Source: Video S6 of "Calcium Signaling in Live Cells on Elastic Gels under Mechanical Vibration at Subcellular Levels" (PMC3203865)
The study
The authors built a device that vibrates a glass probe inserted in a soft polyacrylamide gel, so that a human umbilical vein endothelial cell (HUVEC) growing on the gel is mechanically stimulated without being touched, and they follow calcium in the cell.

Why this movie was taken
It is an example of one cell imaged before and after stimulation. The cell expresses a Cameleon FRET calcium biosensor (ECFP and YPet). Right: colour map of the YPet/ECFP emission ratio, which rises with calcium; no colour key is shown. Left: grey transmitted-light view, probably DIC as in the paper's figure. The probe (about 50 µm wide) is placed below the cell in the image, about 13 µm from its edge, and vibrates horizontally at about 140 Hz. Imaging was paused to place the probe and resumed right after the vibration was triggered. No drug is mentioned for this cell; it is probably an untreated control. Frame interval not stated. Scale bar 25 µm.

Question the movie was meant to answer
Does the calcium signal in the cell change after the gel is vibrated, and if so, when and where?

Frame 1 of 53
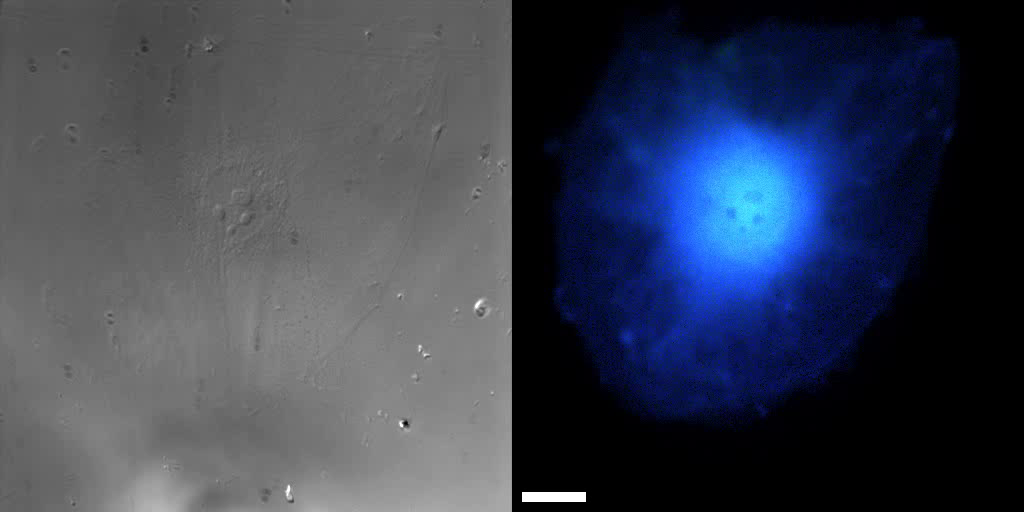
This human endothelial cell appears to be resting, with low calcium across a thin, widely spread body roughly 150 by 180 µm. The FRET map sits near what looks like its low-ratio end, although without a key this is only relative. The sensor fills cytoplasm and nucleus but is sparse in the nucleoli, which match the rounded bodies in the transmitted-light view. The stronger signal around the nucleus probably reflects greater cell thickness and more sensor there, so it is not by itself evidence of a calcium gradient.

Cameleon reports calcium because calcium-loaded calmodulin folds onto its target peptide, bringing ECFP and YPet together. In endothelial cells generally, pumps keep cytosolic calcium near 100 nM by exporting it or loading it into the ER, leaving steep gradients that channels can release within seconds.

The cell grips the gel through integrin adhesions linked to actin. Faint straight fibres running from the perinuclear region, and a taut-looking line along one margin, are probably tension-bearing bundles. Vibrating the gel should strain these links, and the experiment asks whether that opens a calcium route, through membrane channels, ER release or both. This frame provides the baseline; nothing in it shows a response yet.

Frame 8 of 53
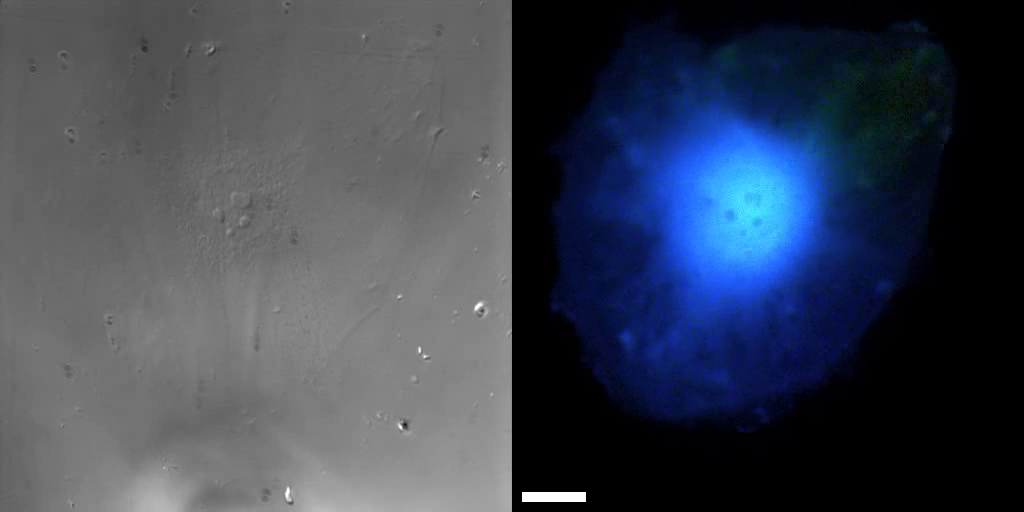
The cell has begun a local calcium rise, in the thin peripheral lobe on the far side of the nucleus from the probe. Cameleon's ratio stayed near baseline for most of the interval, then rose barely perceptibly in this lobe one frame ago and now clearly, over a patch reaching from near the margin toward the nucleus. The nucleus and the probe-side cytoplasm remain low. The lobe's sensor signal is dim, so its ratio is noisy, but a coherent, growing patch argues for real calcium.

A thin lobe has much membrane and little volume, so modest entry or ER release could raise calcium quickly there. In other endothelial work, calcium waves often start at caveolae-rich peripheral sites. The transmitted-light view runs on without the break expected when imaging pauses and the probe is set on the gel, so vibration has most likely not started. Spontaneous activity of an unstimulated cell is therefore the likeliest reading, and the site, far from the probe, fits that.

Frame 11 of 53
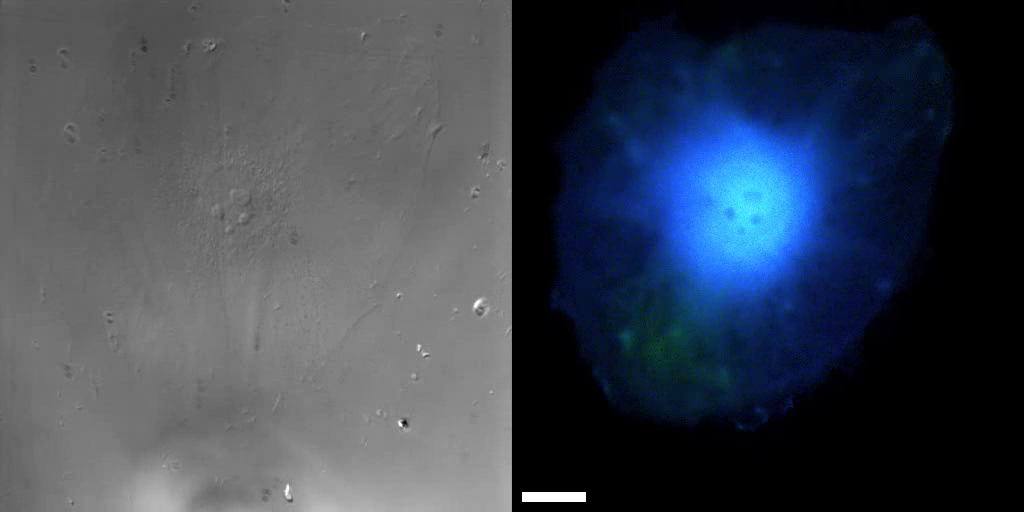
The cell is clearing its first calcium rise while a second builds at another site. In the far lobe, Cameleon's ratio first climbs further and the patch widens by about half, toward the corner and along the adjoining margins. It then falls over the next two frames to a faint residue. As it falls, a faint rise in the probe-side cytoplasm, across the nucleus from the first and off to one side, strengthens into a clear patch. The nucleus and the rest of the probe-side margin change little.

The widening suggests that the source stayed open for about a frame while calcium spread or recruited neighbouring sites. The fall suggests that it then shut and pumps (probably SERCA into the ER and PMCA out of the cell) overtook it, helped by calcium spreading away. No bright front links the two patches, so they look more like separately excitable sites than one wave, although the sensor's strong perinuclear signal could hide a weak one. Local ER release through IP3 receptors, or brief entry through membrane channels, could produce both. The transmitted-light view shows no clear change in cell or gel, so spontaneous activity before vibration remains the likely reading.

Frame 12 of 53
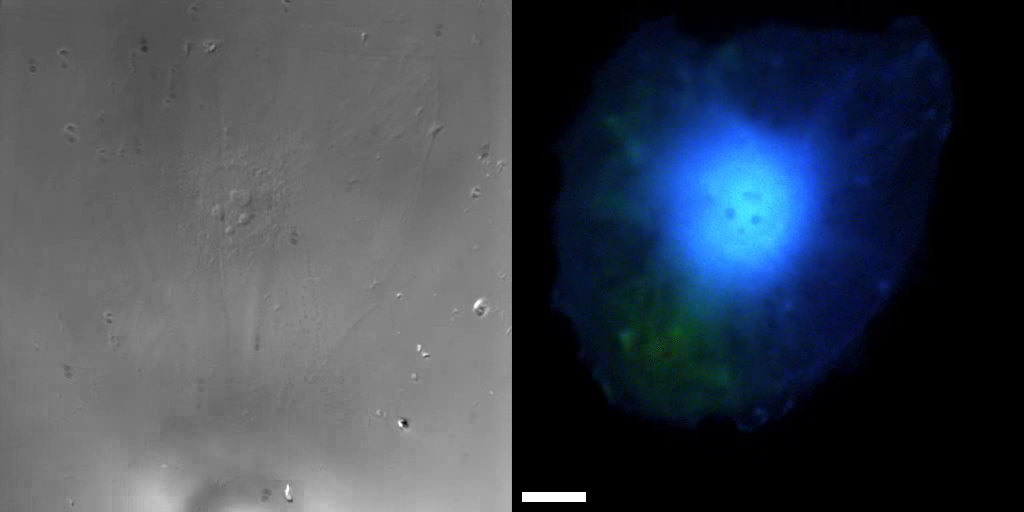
The cell is still extending its second calcium rise. Cameleon's ratio climbs further in the probe-side patch, which roughly doubles in area and spreads toward the nucleus. A weaker rise continues from it along the same flank, fading gradually up to the level of the nucleus, with a separate faint spot farther on toward the far side. The opposite flank stays near baseline, and the nucleus shows no clear rise.

The patch strengthens over its original site while its borders widen, which suggests that its source is still active and not merely spreading what it had already released. The graded tail fits calcium, or released calcium recruiting neighbouring IP3 receptors, moving along the flank. The spot beyond it could be a site that fired on its own.

The out-of-focus shadow near the probe position changes shape, but particles beside it and the nucleoli keep their positions relative to one another, so the gel shows no measurable strain. This patch also began before the change, so the shadow gives no reason to call the rise mechanical.

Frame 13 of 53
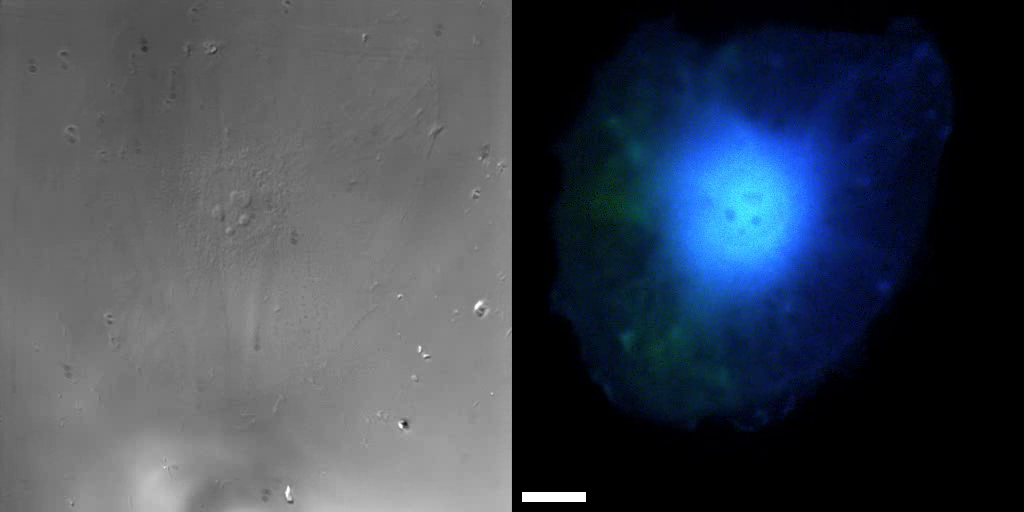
The cell's calcium activity now moves along one flank, from the probe-side patch to the cytoplasm beside the nucleus. Cameleon's ratio falls by about half in the probe-side patch but remains clearly raised there, while the faint flank signal of the previous frame strengthens into a distinct peak roughly 60 µm away. The cytoplasm between them is raised too, well above its resting level, so patch, bridge and flank form one continuous band. The nucleus and opposite flank show no clear rise.

The probe-side source has probably closed, perhaps through calcium-dependent inhibition of IP3 receptors or local store depletion, letting SERCA and PMCA outpace it. The bridge, and the graded tail that preceded it, favour a weak wave in which calcium recruits successive IP3-receptor clusters along the flank. A separate flank site firing slightly later, with its edges overlapping the fading patch, remains possible because the frame interval is unknown.

The shadow near the probe shifts again, but nearby particles and the nucleoli drift together by well under 1 µm. This fits a change of focus or of the raised probe, not local gel deformation, so the trigger is more likely internal.

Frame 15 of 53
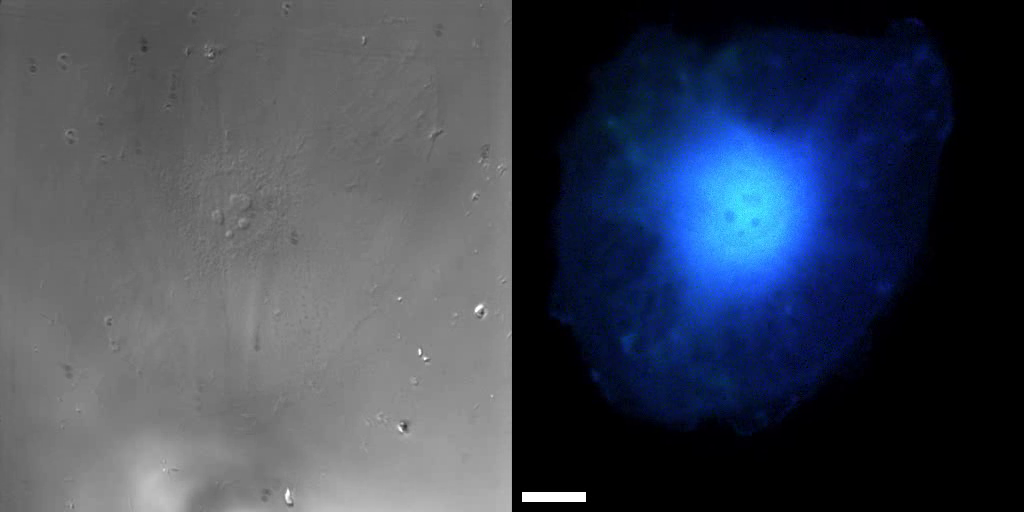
The cell has cleared its flank activity and is back near its resting level. Cameleon's ratio beside the nucleus halves in the first frame step, together with the probe-side remnant. By now both are close to baseline, with a faint residue along the flank, centred farther toward the far lobe than the earlier peak. The nucleus shows no clear change.

The weak signal that lingers longest is therefore the one farthest from the probe-side start, as expected if activity ran along the flank and died out, though a late separate site would look alike. Each source seems to open briefly and then close, after which SERCA and PMCA probably remove the calcium, helped by buffering and diffusion. All the rises so far stayed within part of the cell and faded within a few frames. This fits releases from IP3-receptor clusters or brief channel openings better than sustained entry, though the movie cannot separate the two.

The shadow near the probe persists almost unchanged while calcium falls, so whatever it represents does not hold calcium up, and spontaneous firing remains the simplest explanation.

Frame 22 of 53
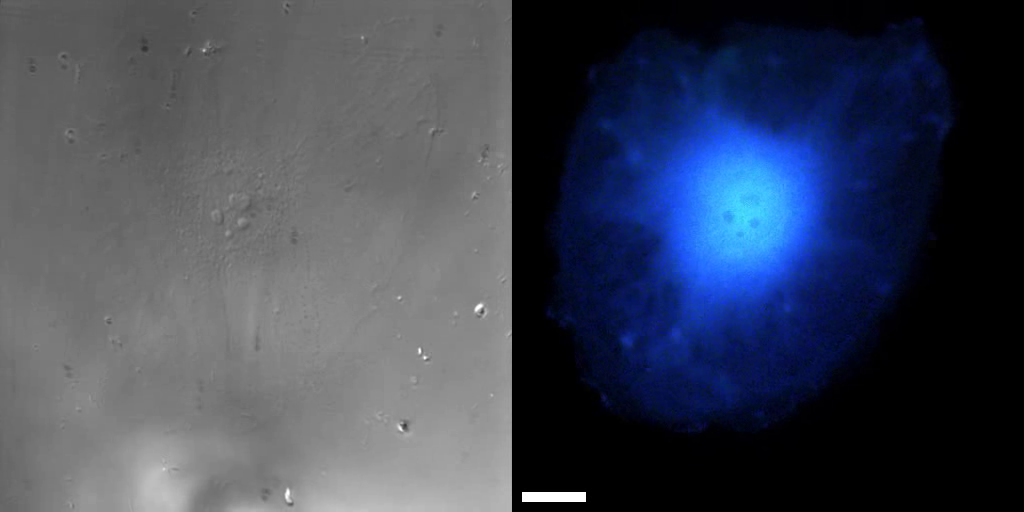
The cell stays in a quiet period, holding calcium near its resting level after its local rises. The faint residue along the flank fades within about a frame, and Cameleon's ratio then stays low on both flanks, on the probe side and around the nucleus. The far lobe, where the first rise occurred, also stays at its resting level.

The complete recovery shows that the earlier rises left no lasting calcium load. SERCA and PMCA are probably balancing leak again, while ER stores refill and IP3 receptors recover from inhibition. The silence could therefore be a refractory period, or simply the gap between irregular spontaneous events.

The shadow near the probe position remains with little change and the view runs on without a break, so the probe has probably not yet been set on the gel. This gives a quiet baseline before stimulation.

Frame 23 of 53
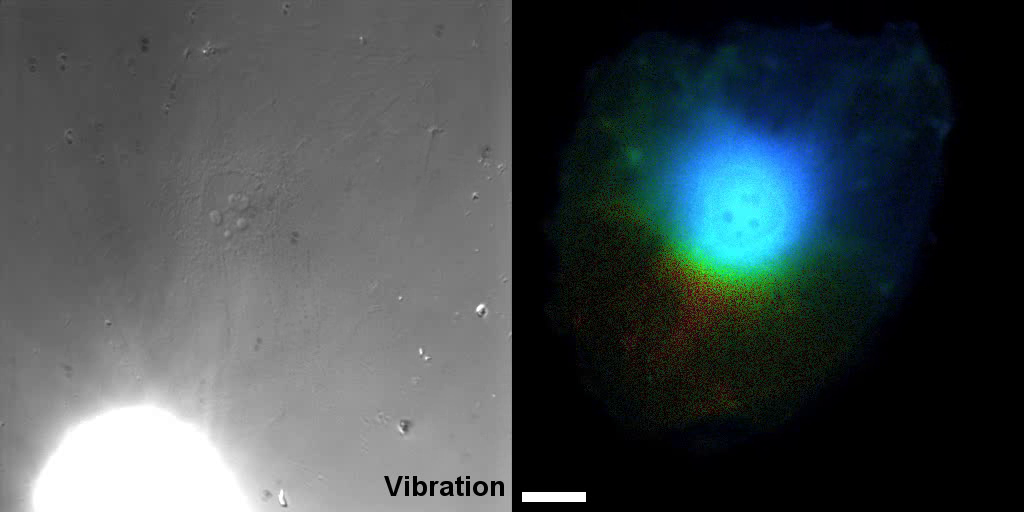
The cell now answers the vibrated gel with a calcium rise far larger and wider than its earlier local events, covering over half of its cytoplasm. Cameleon's ratio is highest between nucleus and probe, up to the near nuclear border, with weaker rises along both flanks. The far side rises only slightly, less than in its own earlier local event, and the nucleus rises modestly. Sensor signal is dim in the thin cytoplasm, and glare from the probe could bias the ratio there.

High-speed recordings of the gel from this study put the strongest strain under the part of the cell nearest the probe, falling several-fold toward the far side, which matches this gradient. Strain transmitted through adhesions and actin therefore probably opens mechanosensitive channels, amplified by ER release through IP3 receptors. TRPM7 is a candidate, since inhibiting it weakened the response of these cells to a similar vibration (PMC4422584). Because imaging paused while the probe was placed, the origin and speed of the rise are unseen, and placement itself could have contributed. A particle beside the probe has shifted about 2 µm toward it, so the resting probe also seems to deform the gel.

Vibration is first marked here, so the earlier rises were probably spontaneous, and the earlier shadow was not evidence of vibration.

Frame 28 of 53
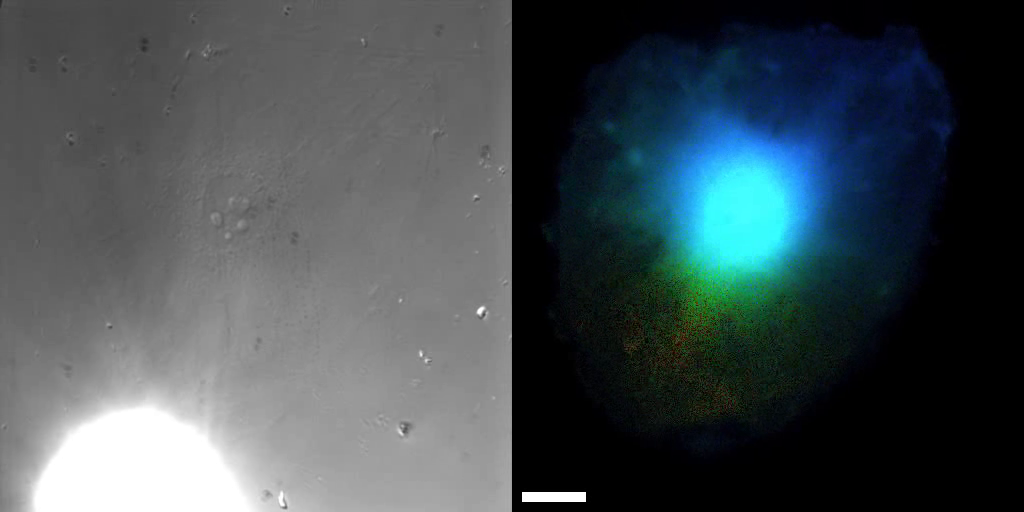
The cell spreads its large calcium rise a little further, holds it for several frames and then starts to clear it. Over the first one or two steps Cameleon's ratio climbs at the near nuclear border, along one flank and in the nucleus. It then stays high between nucleus and probe, eases slightly, and drops clearly in the current frame. The flank and the border beside the nucleus fall most, leaving a weaker remnant in the central probe-side cytoplasm. The far side keeps only its slight rise and loses it gradually, so no strong wave crosses the cell.

The plateau suggests that entry or ER release kept pace with removal for a while. Channel inactivation, IP3-receptor inhibition or store depletion probably then let SERCA and PMCA win. The struck probe's vibration dies away quickly: high-speed recordings of this gel show strain more than halving within about 50 ms, and none was seen a few seconds after triggering in a sister device (PMC4422584). The plateau therefore probably outlasts the vibration, and the label marks the trigger, not its duration.

The probe's glare is unchanged as the ratio falls, so glare alone cannot account for the rise. The nuclear signal has flattened at one level of the display, hiding the nucleoli. Its peak cannot be graded, but it looks smaller than the rise in the adjacent cytoplasm.

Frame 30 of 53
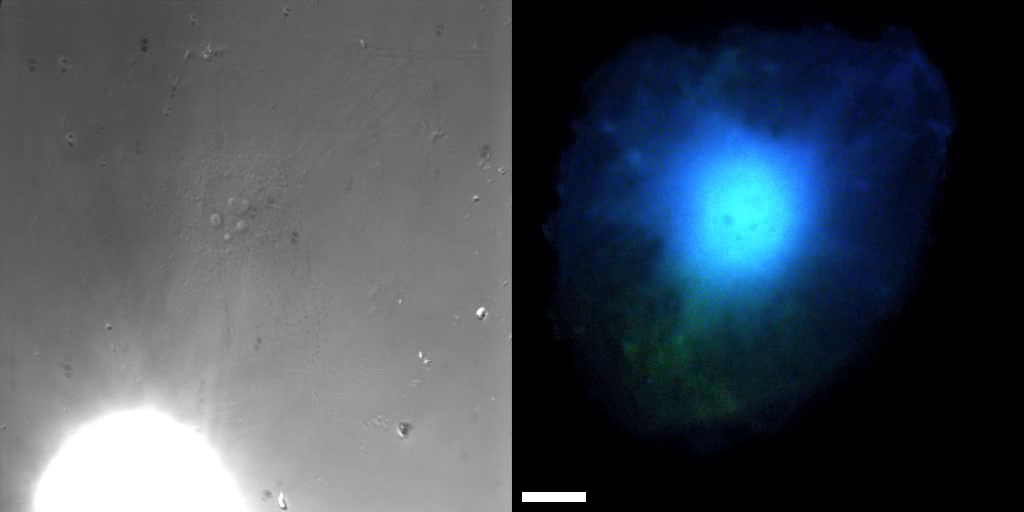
The cell is now clearing most of its vibration-induced calcium, with the fall continuing through both frame steps. Cameleon's ratio drops along the flank and near the nucleus. A remnant persists in the thin cytoplasm on the side nearest the probe, by now no higher than the local rise the cell made there before vibration, while the far side stays low.

SERCA and PMCA are probably outpacing a source that has closed or weakened. The remnant could mark the most strained region, where channels close last. Slower local removal, or simply a higher starting level there, would leave the same pattern.

The nucleoli reappear as the nuclear signal leaves its flattened level and its ratio begins to ease, later and more slowly than the cytoplasm beside it. The nucleus therefore probably shared part of the rise, calcium passing through nuclear pores and clearing slowly, although overlying cytoplasm contributes to this signal.

The probe stays in place as calcium falls, so its static pressure on the gel does not sustain the response. The vibration itself had probably died away within seconds of the trigger, leaving closing channels, desensitised receptors or emptied stores to explain the decay.

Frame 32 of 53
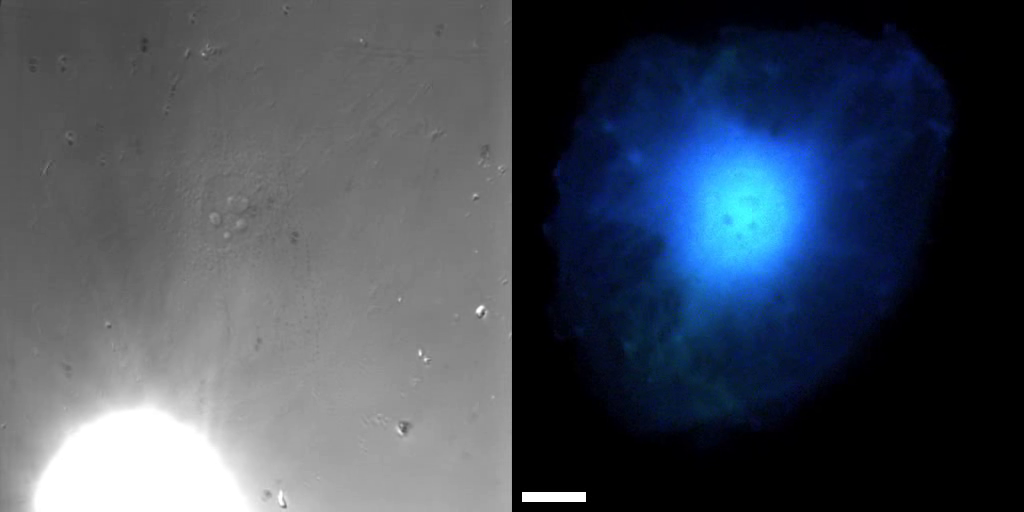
The cell has nearly finished clearing the vibration-induced calcium. Cameleon's ratio in the probe-side remnant falls in both frame steps to just above baseline, leaving a faint trace in the same thin cytoplasm. The ratio over the nucleus and its probe-side border also eases, though the nucleus still sits above its level before vibration, while the far side stays low.

The remnant fades in place and neighbouring cytoplasm does not rise, so calcium is probably being removed by SERCA and PMCA more than spread through the cell. Its central and marginal parts dim together instead of shrinking toward the probe. This gives no support to channels staying open longest where strain is greatest, and fits ordinary decay from a higher starting level.

The response has lasted about nine frames, but this cannot be set against the few frames of each earlier rise, because the interval may have changed across the pause. A sister study imaged every 30 s before stimulation and as often as every 5 s after it (PMC4422584). The probe stays in place while vibration has probably long ceased, so the decay reflects the cell's own shut-off and pumping under a steady load.

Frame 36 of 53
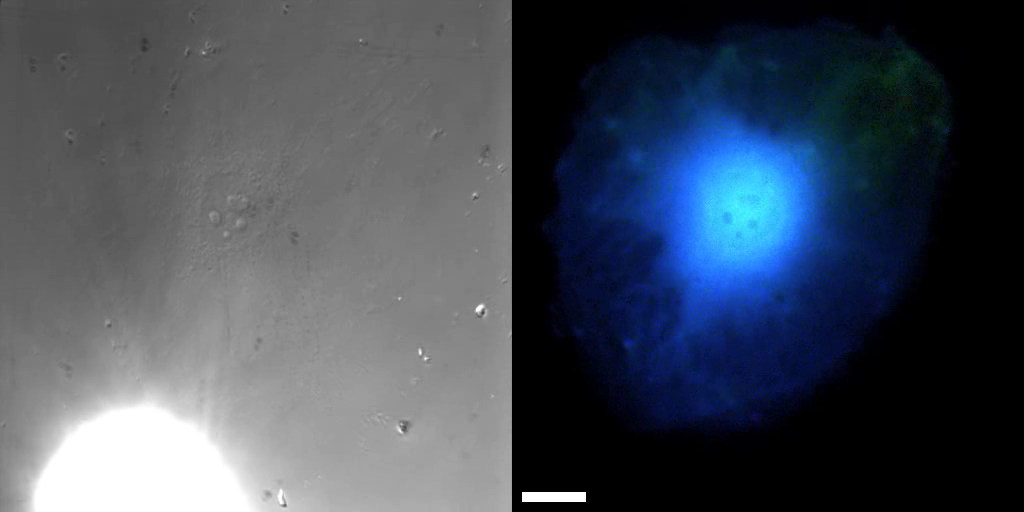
The cell has finished clearing its vibration-induced calcium and is now starting a new local rise in the far lobe, across the nucleus from the probe. Cameleon's ratio on the probe side reaches baseline early in the interval. A very faint tint then appears along the far margin, and within two frames it strengthens into a clear patch in the lobe that reaches toward the nuclear flank. The nucleus does not visibly join in.

This rise resembles the pre-stimulus events in size and place, probably recurring at or near the first site, so spontaneous IP3-receptor release or brief channel entry may simply have resumed. The far side stayed low during the vibration response, leaving its stores and receptors probably ready to fire, while probe-side sites may still be refractory. No front crosses between them, which argues against a travelling wave, but slow IP3 spread or continuing weak strain could still have triggered it.

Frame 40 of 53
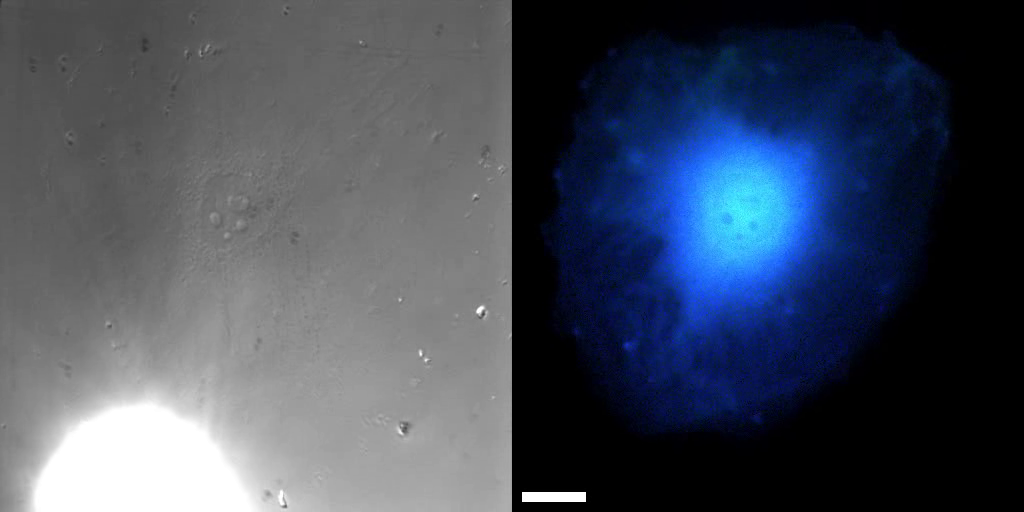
The cell clears the new far-lobe calcium rise and returns close to rest, with no other site clearly firing. Cameleon's ratio weakens in place over the first two frame steps, leaves only a trace by the third and is near baseline now. Neither the nuclear flank nor the probe side rises as the lobe falls, and the nuclear signal changes too little to call.

The lobe's source therefore probably closed soon after the patch appeared, leaving SERCA and PMCA to remove the calcium, with diffusion and buffering thinning the rest. The rise stayed in one lobe, the one that fired first before vibration, and was as small as that event and unlike the broad response near the probe. This strengthens the reading that spontaneous local activity has resumed, rather than the vibration response spreading late across the cell. The vibration itself should have ended well before, but the probe still presses on the gel, so a weak influence of this steady strain cannot be excluded.

